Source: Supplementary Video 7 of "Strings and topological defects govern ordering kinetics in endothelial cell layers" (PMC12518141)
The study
The authors expose confluent layers of primary human aortic endothelial cells (HAOECs) to constant shear flow in a channel slide, film large stitched fields by phase contrast (10x air objective) for up to 64 h, and compare cell orientation over time with an active nematic model.

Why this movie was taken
It puts cell motion and cell orientation on the same images. It uses the phase contrast recording of Supplementary Movie 1 (flow from left to right; 20 dyn/cm2 in the caption, 15 in part of the methods). No fluorescent marker. Black lines: local cell orientation. Yellow arrows: tracked cell velocity. Colour overlay: velocity along the horizontal flow axis, vx, from -15 (blue, leftward) to 15 µm/h (red, rightward). Single panel, after a title card; clock at top left, ending at 64 h; the colour bar covers part of the left side. Images were acquired every 20 min; the interval between movie frames is not stated. Scale bar 500 µm.

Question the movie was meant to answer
How do the cells move relative to the flow axis over time, and how does this motion relate to local cell orientation?

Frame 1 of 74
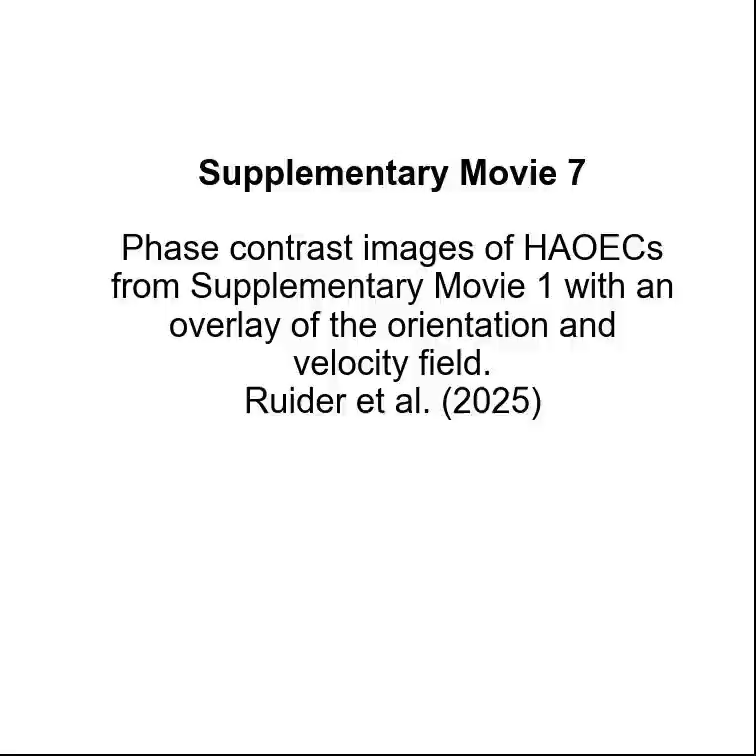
Human aortic endothelial cells form the one-cell-thick lining of the aorta, held together by VE-cadherin junctions that couple to actin and anchored below through integrins. Blood drags on their apical surface, and work on other endothelial layers shows that they sense this shear through junctional complexes containing PECAM-1, VE-cadherin and VEGF receptors, along with ion channels and the glycocalyx. Over hours to a day or so, they typically remodel stress fibres and junctions, elongate and align, often parallel to flow, though the direction depends on cell type and shear level. They also crawl, upstream or downstream depending on conditions. Because each cell pulls on its neighbours, orientation and movement can spread through the sheet as collective behaviour. An elongated cell defines an axis without a head or tail, which is why an active nematic is a plausible model: cells can share an axis yet migrate either way along it.

The experiment asks whether cells under constant shear move with, against or across the flow, and whether they travel along their own long axes. This frame is only the title card, so it shows no cells; the monolayer's starting order, motion and confluence remain to be seen.

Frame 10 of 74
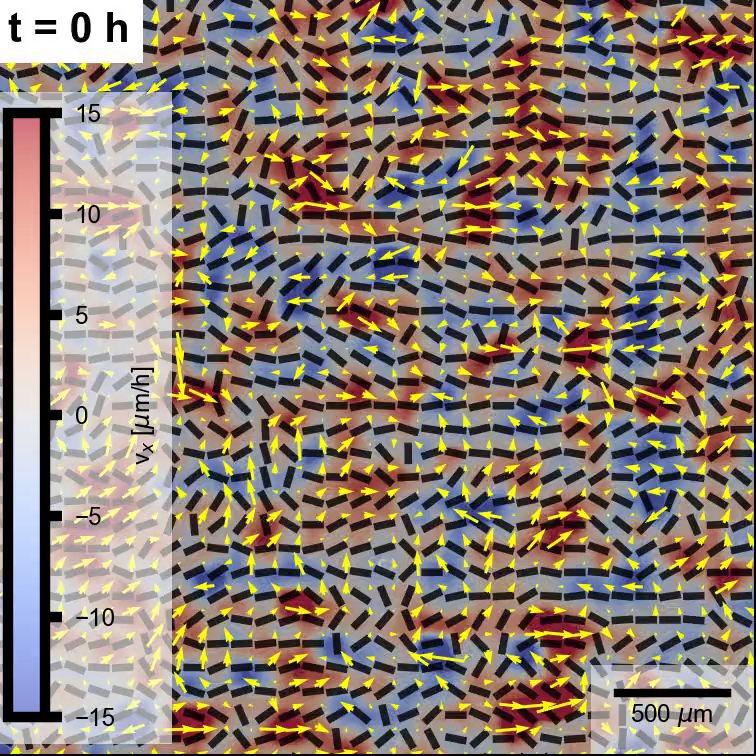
The endothelial layer is already crawling at the start of the recording, but without a common direction. Patches roughly 100 to 300 µm across, probably several cells each, move downstream while neighbouring patches move upstream, some near 15 µm/h either way. Fluid drag pushing the sheet would favour one direction everywhere, so these opposing streams suggest active migration, with cells pulling on neighbours through junctions and pushing off the substrate by actin and integrin traction.

Cell axes are not random either: about 60% lie within 30° of the flow axis, nearly twice the share expected by chance, interrupted by tilted or crosswise patches. Shear typically takes hours to align cells, so this bias may come from seeding, channel shape or earlier flow exposure; the frame cannot say which. Motion and shape are barely coupled so far: fast cells head along their local axis no more often than chance. In the lower half many arrows share a drift across the axes, toward one side of the channel; collective pulling could do this, but so could a small image-registration offset.

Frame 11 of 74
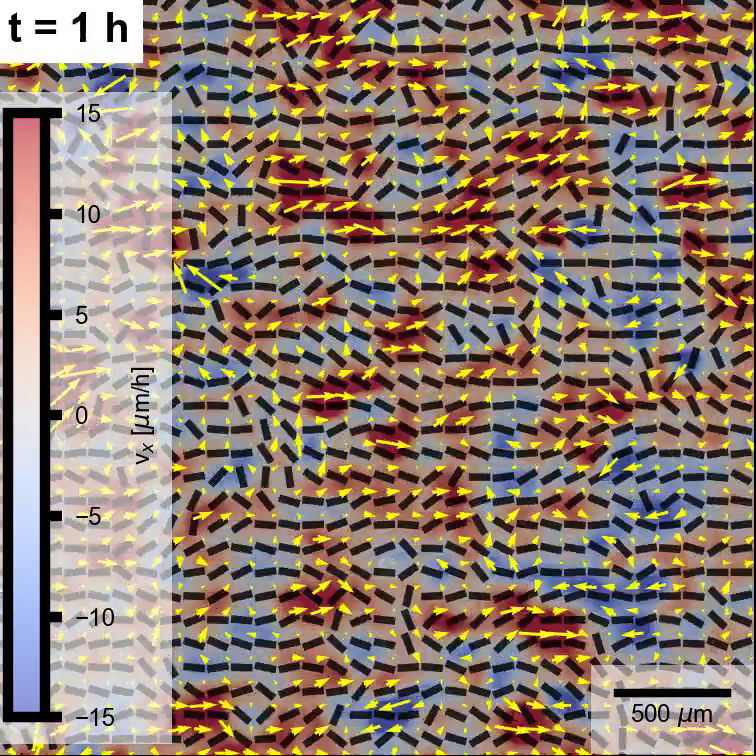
The endothelial cells now move mostly downstream: the share of sites moving that way has risen from about half to 58%, and the upstream share has fallen from 24 to 16%, though upstream groups persist, mainly toward the downstream side of the field. In bovine aortic cells under similar shear, activated Rac gathers at the downstream edge within 30 min (PMC5708838), which could favour protrusion there; one interval does not establish a trend.

Cell axes are shifting as well. The share lying more than 45° from the flow axis has dropped from about 15 to 10%, so shape and crawling both change within this hour and neither clearly leads. Several tilted and crosswise patches nevertheless persist near where they were, so orientation still appears to hold longer than velocity. Many fast groups have formed or faded, as expected if cells take turns pulling their neighbours, while others remain in place.

The broad sideways drift in the lower half has largely gone, as a small image-registration offset would explain; such an offset could also add to the downstream bias.

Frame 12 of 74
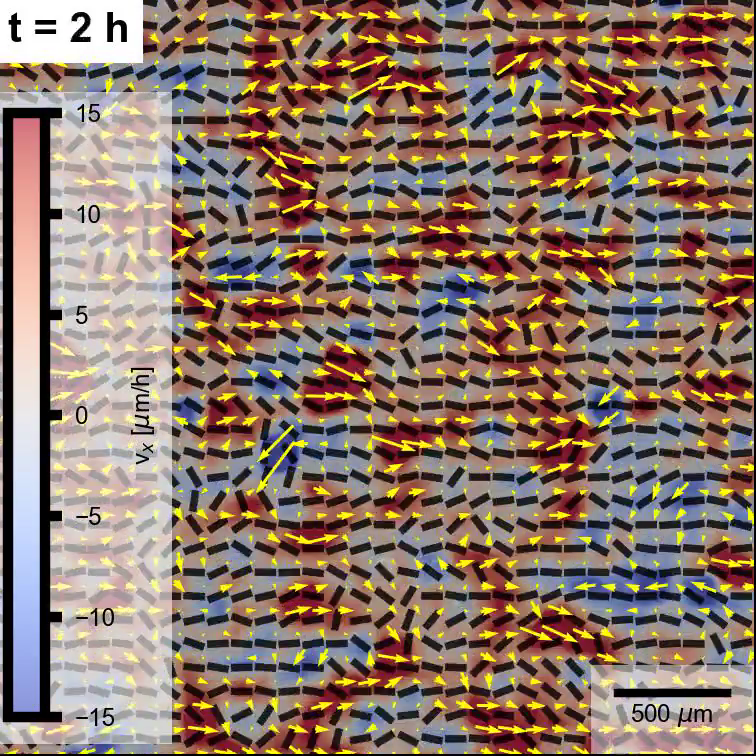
The endothelial cells keep their downstream bias for a second hour. Fast downstream groups are more numerous while upstream ones have shrunk, which fits early migratory polarisation by shear, probably through Rac-driven protrusion. Image offset could still add to the bias: the weak sideways component shared by many cells has reversed since 1 h, more like shifting registration than a change in crawling.

Against that background, some groups hold their course. An upstream stream several hundred micrometres long persists toward the downstream side, beside downstream-moving neighbours, so these cells probably retain their own polarity and coordinate through junctions.

Cell axes are gaining alignment in step with this bias: steep axes, more than 45° from the flow, have fallen from about 15% at 0 h to 9%. One small crosswise patch has gone while steep axes appear some 200 µm downstream; cells at about 15 µm/h cannot travel that far, so this reflects local reorientation or measurement noise.

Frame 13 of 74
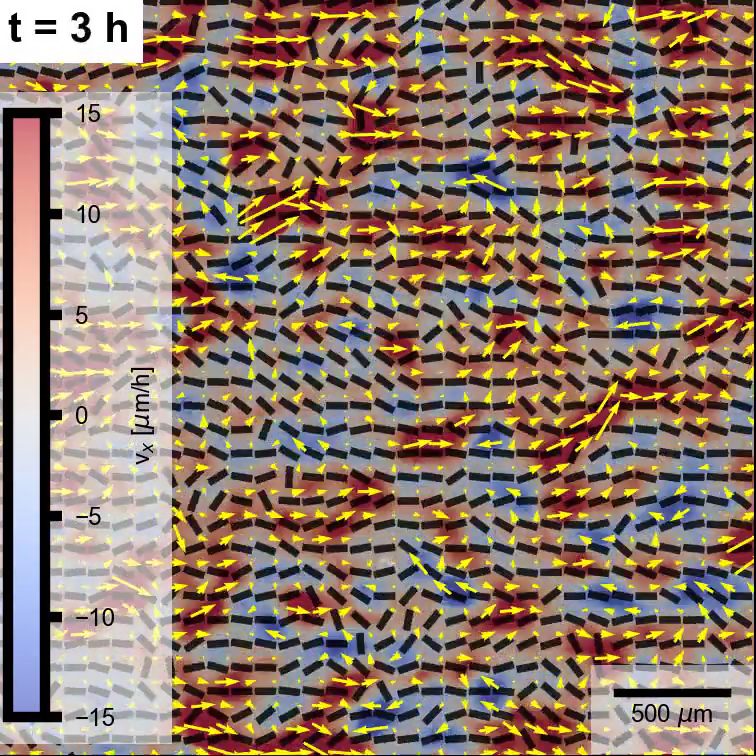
The endothelial layer still moves mainly downstream, but the bias has not clearly grown since 2 h, so a steady build-up of shear-driven polarity is not yet shown. Fast groups keep turning over: a downstream group near the centre has slowed, while others have sped up elsewhere, including a curved stream several cells long that bends across the flow and then runs downstream. This suggests cells can guide one another around a turn, probably through junctional pulling.

Some upstream groups hold their place, although the long stream toward the downstream side is now shorter and broken.

Near the centre, cells sharing a tilted axis moved both ways along it at 2 h. They have mostly slowed, yet the tilt remains, so shape appears to outlast crawling, as expected if stress fibres and junctions turn over more slowly than protrusions. Across the layer, alignment with the flow keeps rising even while the bias pauses: steep axes are now about 7%, half their share at 0 h. The shared sideways component has reversed again, which strengthens the case for registration offset.

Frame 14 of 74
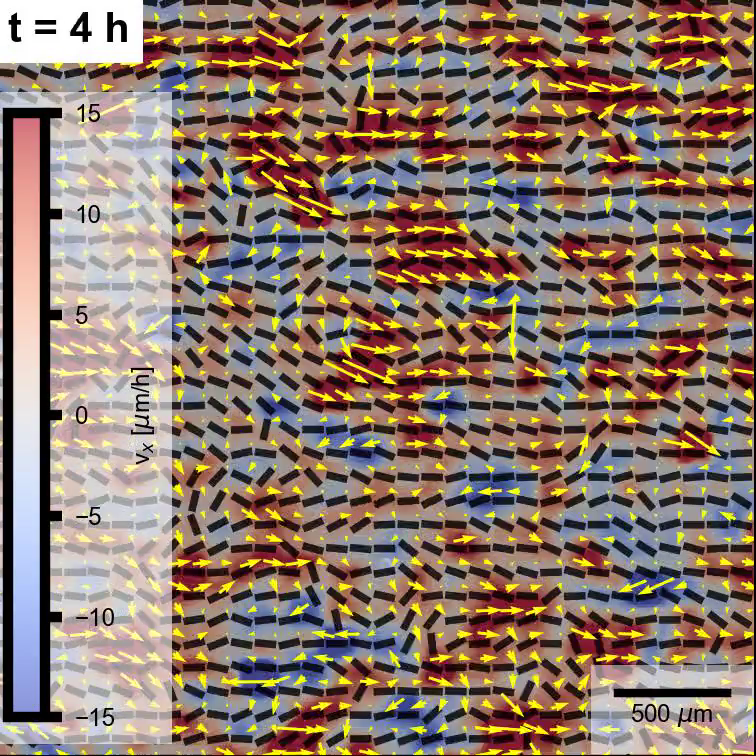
The endothelial cells keep a net downstream bias, but individual streams are rebuilt within the hour. The curved stream seen at 3 h has dissolved, while a downstream group about 500 µm long has strengthened above the centre. Upstream cells remain as well: one group has grown in the lower part of the field, while the long stream toward the downstream side has shrunk to a short remnant. Local turnover of polarity, passed between neighbours through junctional pulling, explains this better than uniform drag.

The tilted patch near the centre is informative. Its axes survived the slow period at 3 h, and cells at its edge now crawl fast and diagonally downstream, roughly along that tilt. Elongated shape may therefore act as a lasting track, probably through stress fibres and adhesions, while protrusive polarity sets speed and direction.

Cells continue to line up with the flow: almost three quarters of axes now lie within 30° of it, against 60% at 0 h. The shared sideways component has reversed once more, again suggesting registration offset, which may exaggerate the diagonal headings.

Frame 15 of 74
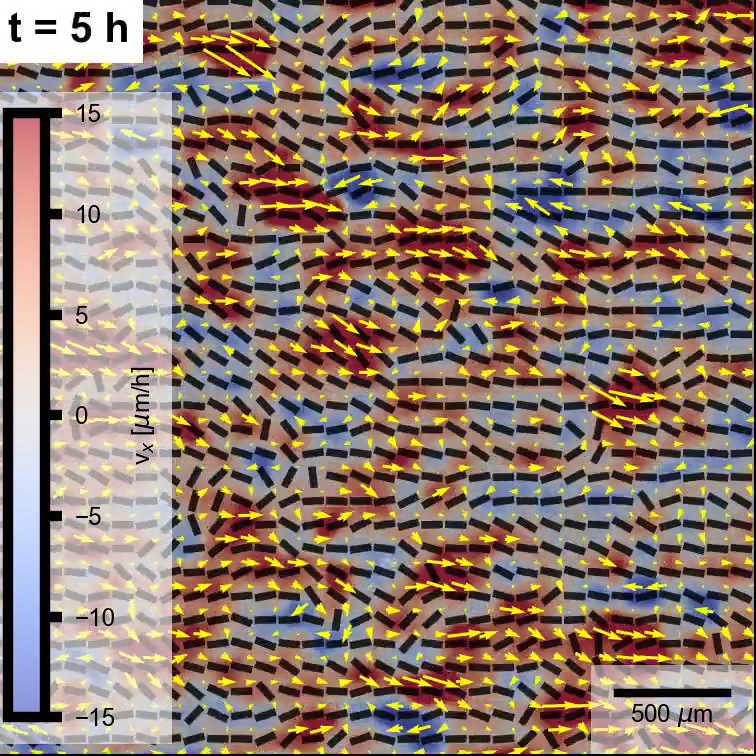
The endothelial layer keeps its downstream bias, while its upstream streams are replaced rather than simply lost. The upstream group in the lower part of the field has largely given way to downstream crawling, but two others have strengthened above the centre. One runs against a fast downstream group only about a cell or two away. Uniform drag or image offset cannot produce such opposed neighbours, so these cells probably keep their own Rac-driven front-rear polarity and slide past one another by remodelling junctions.

The group that crawled diagonally downstream upstream of this pair now heads almost straight along the flow, and the local axes have swung with it. Orientation is therefore not always the slower partner, as I implied earlier: here cells turned shape and heading together within the hour, or other cells moved in. By contrast, the tilted patch near the centre still keeps its axes, and its cells still move roughly along them.

Across the layer, fast cells now follow their local axis more often than chance, as they did not at 0 h. Alignment with the flow has edged up again.

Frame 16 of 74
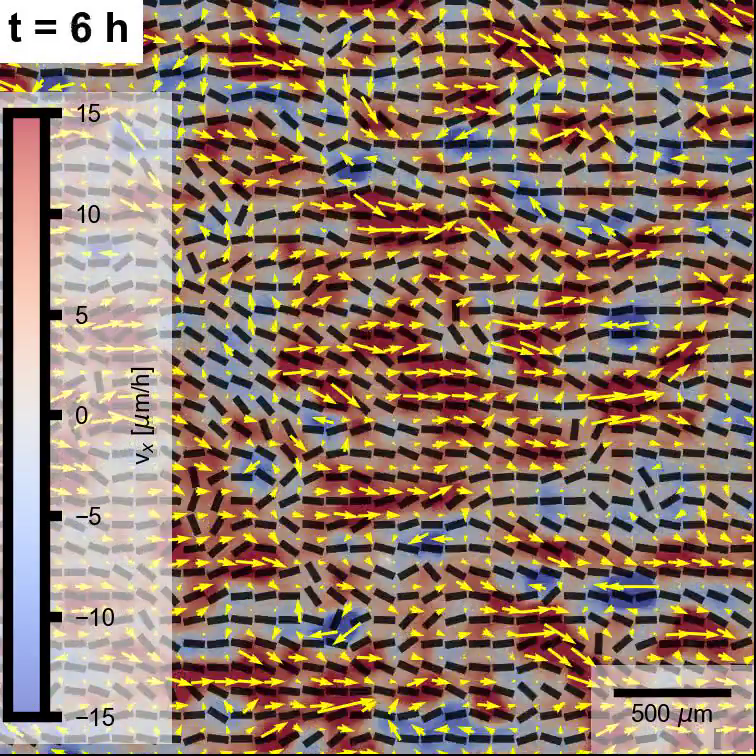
The endothelial layer now carries wider downstream streams than at 5 h, most clearly near the centre, where separate groups have become a broad band. Upstream groups above it have shrunk, but others have strengthened in the lower part of the field, so shear may bias protrusive polarity without imposing it on every cell.

One fast stream above the centre now lies about 400 µm farther downstream. Cells at these speeds would cover only a small fraction of that, so the crawling state was probably relayed between neighbours through junctional pulling, or arose independently.

In the tilted central patch, the axes have flattened somewhat but remain oblique, while many cells now head closer to the flow axis. Shape is thus a looser track than I suggested. A small cluster of crosswise axes just downstream persists among slow cells between faster groups, possibly an orientation defect.

Slow cells' sideways motion now differs between regions, so a single whole-image offset cannot explain it all; stitching could still contribute.

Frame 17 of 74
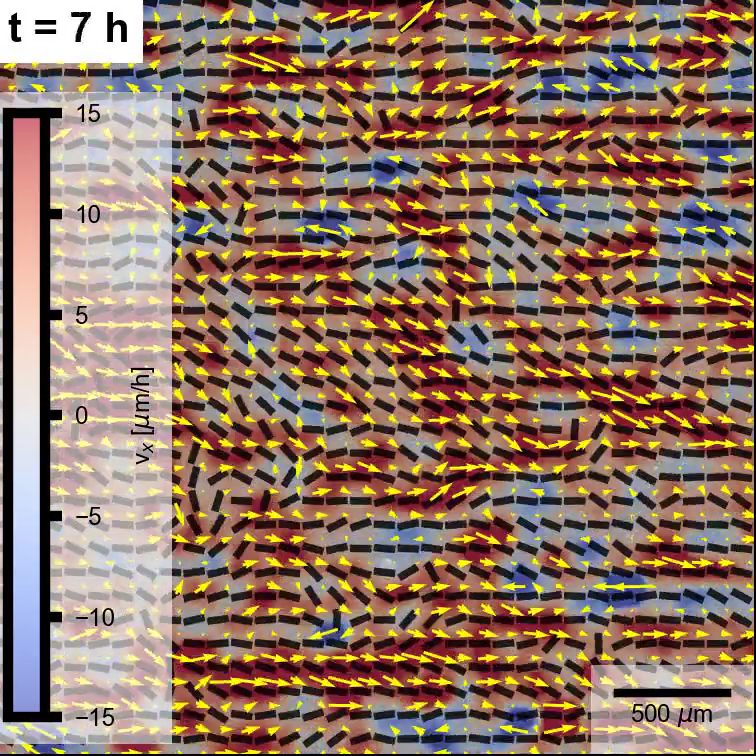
The endothelial cells have extended their downstream movement: the broad central band of 6 h now reaches back into the tilted patch, where many slow cells have begun crawling. Most head diagonally along their long axes, which remain oblique, so my view at 6 h of shape as only a loose track was too strong. Probably stress fibres and adhesions keep the axis while shear or pulling neighbours select the downstream end. However, the same sideways lean appears among some flatter cells nearby, and sideways motion near the top has reversed, so image offset may still contribute.

Not all cells comply. One upstream group in the lower part of the field has held its place, and others have appeared above the centre. The fast stream there has faded, while another has arisen some 400 µm upstream, which weakens the idea of a simple downstream relay.

The small crosswise cluster persists among slow cells even as faster neighbours pass, consistent with an orientation defect. Such places have become rare: steep axes have dropped from about 15% at 0 h to 5%, and over three quarters of axes now lie within 30° of the flow.

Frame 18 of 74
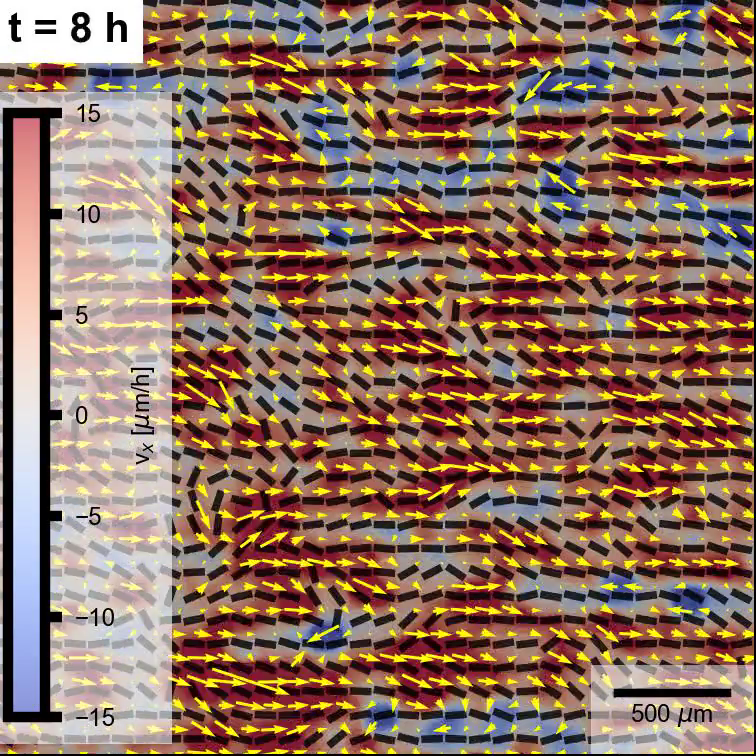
The endothelial layer strengthens its downstream crawling again, to a median near 6 µm/h, as cells between the fast streams speed up and the streams begin to merge. Polarity is probably spreading by recruitment of slow neighbours, with shear favouring the downstream end of each cell. Alignment with the flow, which rose steadily over the first seven hours, has now levelled off, so the sheet is gaining speed without a further gain in order.

In the lower part of the field, toward the upstream side, cells in a steeply tilted patch now move mainly across the flow along their axes. Just downstream, newly fast cells veer diagonally the other way, also near their local axes. Such opposite turns so close together are hard to explain by image offset, and favour elongated shape guiding traction locally. Sideways motion near the top has reversed again, however, so offset remains likely there.

Upstream crawlers persist: a small group below the tilted patch holds its place beside a fast downstream stream, and others have appeared near the top. The small crosswise cluster near the centre also remains.

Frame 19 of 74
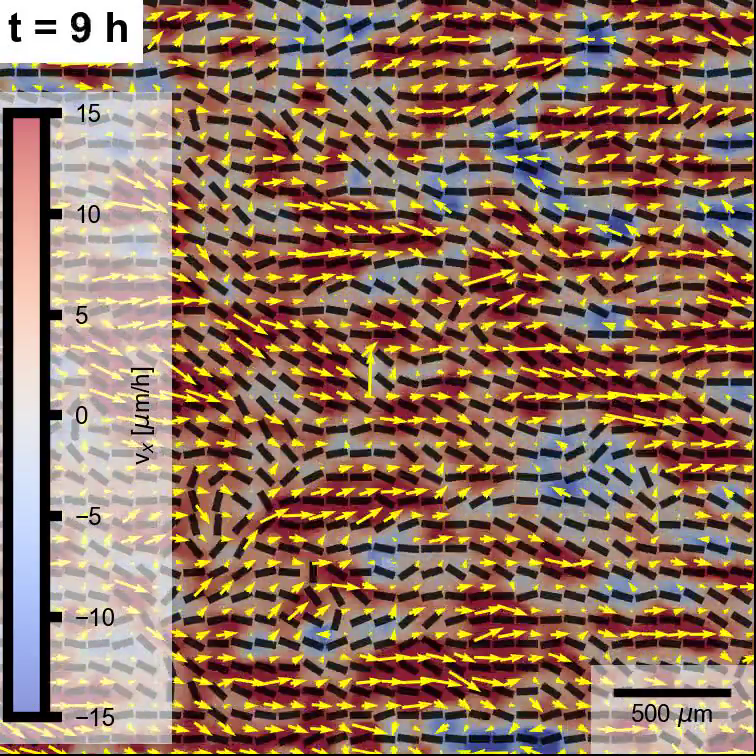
The endothelial layer stays biased downstream, but the strengthening seen at 8 h has not continued everywhere. A slow or upstream-crawling patch has opened below the centre, toward the downstream side, and another upstream group has widened near the bottom, while the one below the steeply tilted patch has weakened. Polarity is evidently still reversible under constant shear.

The steep patch keeps its axes although most of its crosswise motion has faded. Beside it, a fast stream has lengthened: cells climb along steep axes, then turn downstream where the axes flatten, probably guided by stress fibres and adhesions.

Slow cells across much of the field now share the opposite sideways drift to 8 h, so offset may exaggerate that climb. Cells in the oblique central patch, however, still head along their axes against this drift, which is stronger evidence for shape guidance. The crosswise central cluster looks less steep, so it may be resolving. One isolated sideways velocity there is probably a tracking error.

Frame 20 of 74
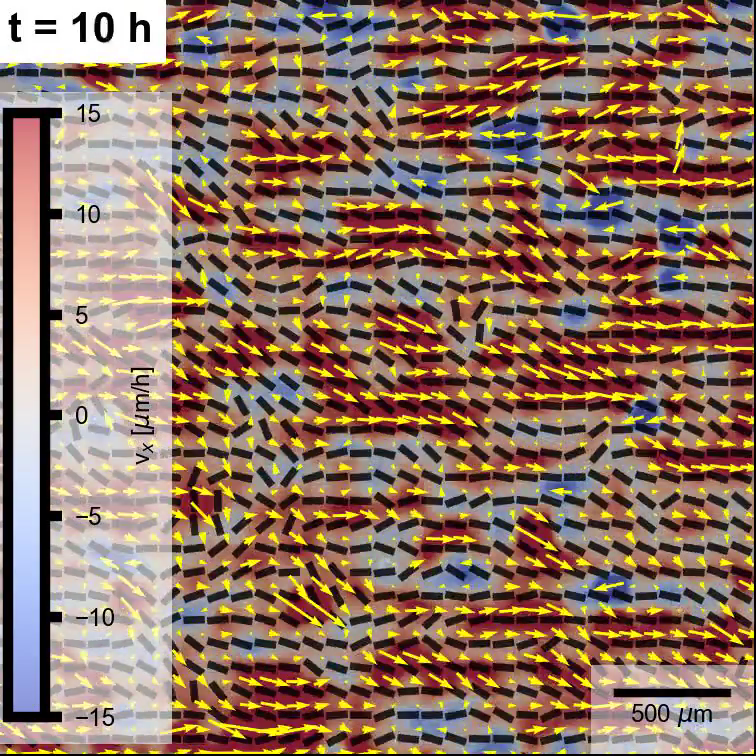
The endothelial layer keeps its downstream bias, but its upstream movement is now split into small, scattered groups, often only a cell or a few wide. The slow patch below the centre has partly returned to downstream crawling, while an upstream group above the centre persists between downstream-moving neighbours. Shear probably favours downstream polarity without preventing local reversals; some of the smallest groups may be tracking errors.

Beside the steep patch in the lower field, the climbing stream has faded. Just below it, fast cells now head diagonally the other way, along axes whose tilt has also changed. Axis and traction can evidently change together within the hour, although cell exchange could contribute. The shared sideways drift has reversed again, so offset may exaggerate this new heading. Fast cells near the top still veer against that drift, which supports real steering there.

My suggestion that the crosswise central cluster was resolving looks premature: a compact group of steep axes is present near the centre, among slow cells. Alignment has stayed level since 7 h, but it has become one-sided. At 0 h axes tilted about equally to both sides of the flow; now 43% lean more than 15° to the right of it, looking downstream, and only 10% to the left.

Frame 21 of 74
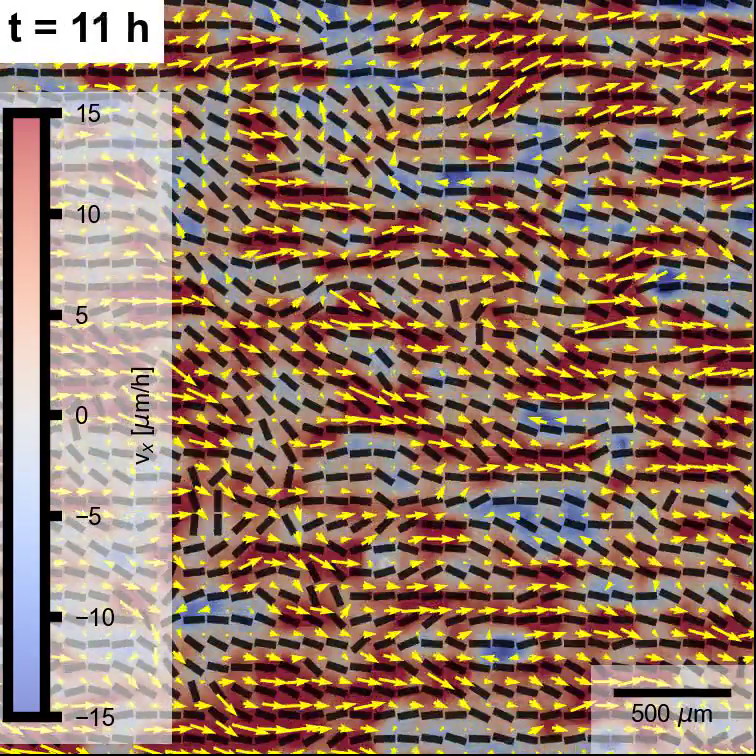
The endothelial layer stays biased downstream as its streams are reshuffled. The broad central band now looks like shorter streams, but its cells still average close to 7 µm/h downstream, so fast and slow groups are trading places rather than the band stalling.

The clearest reversal lies below the centre, toward the downstream side. Cells there crawled downstream at 10 h, the fastest diagonally; an upstream-moving patch about 500 µm wide now overlaps that place. Local axes keep nearly the same oblique tilt, about 20° from the flow, and many arrows now point the other way along it, at lower speed. This is what headless, tailless order allows: stress fibres and adhesions probably preserve the axis while Rac-driven protrusion switches ends, although cells may also have been exchanged.

Near the top, a fast stream climbs more steeply across the flow along similarly tilted axes. Slow neighbours also lean that way, so image offset may exaggerate the turn.

The steep central cluster persists, again consistent with a lasting defect. Alignment with the flow has not improved since 7 h.

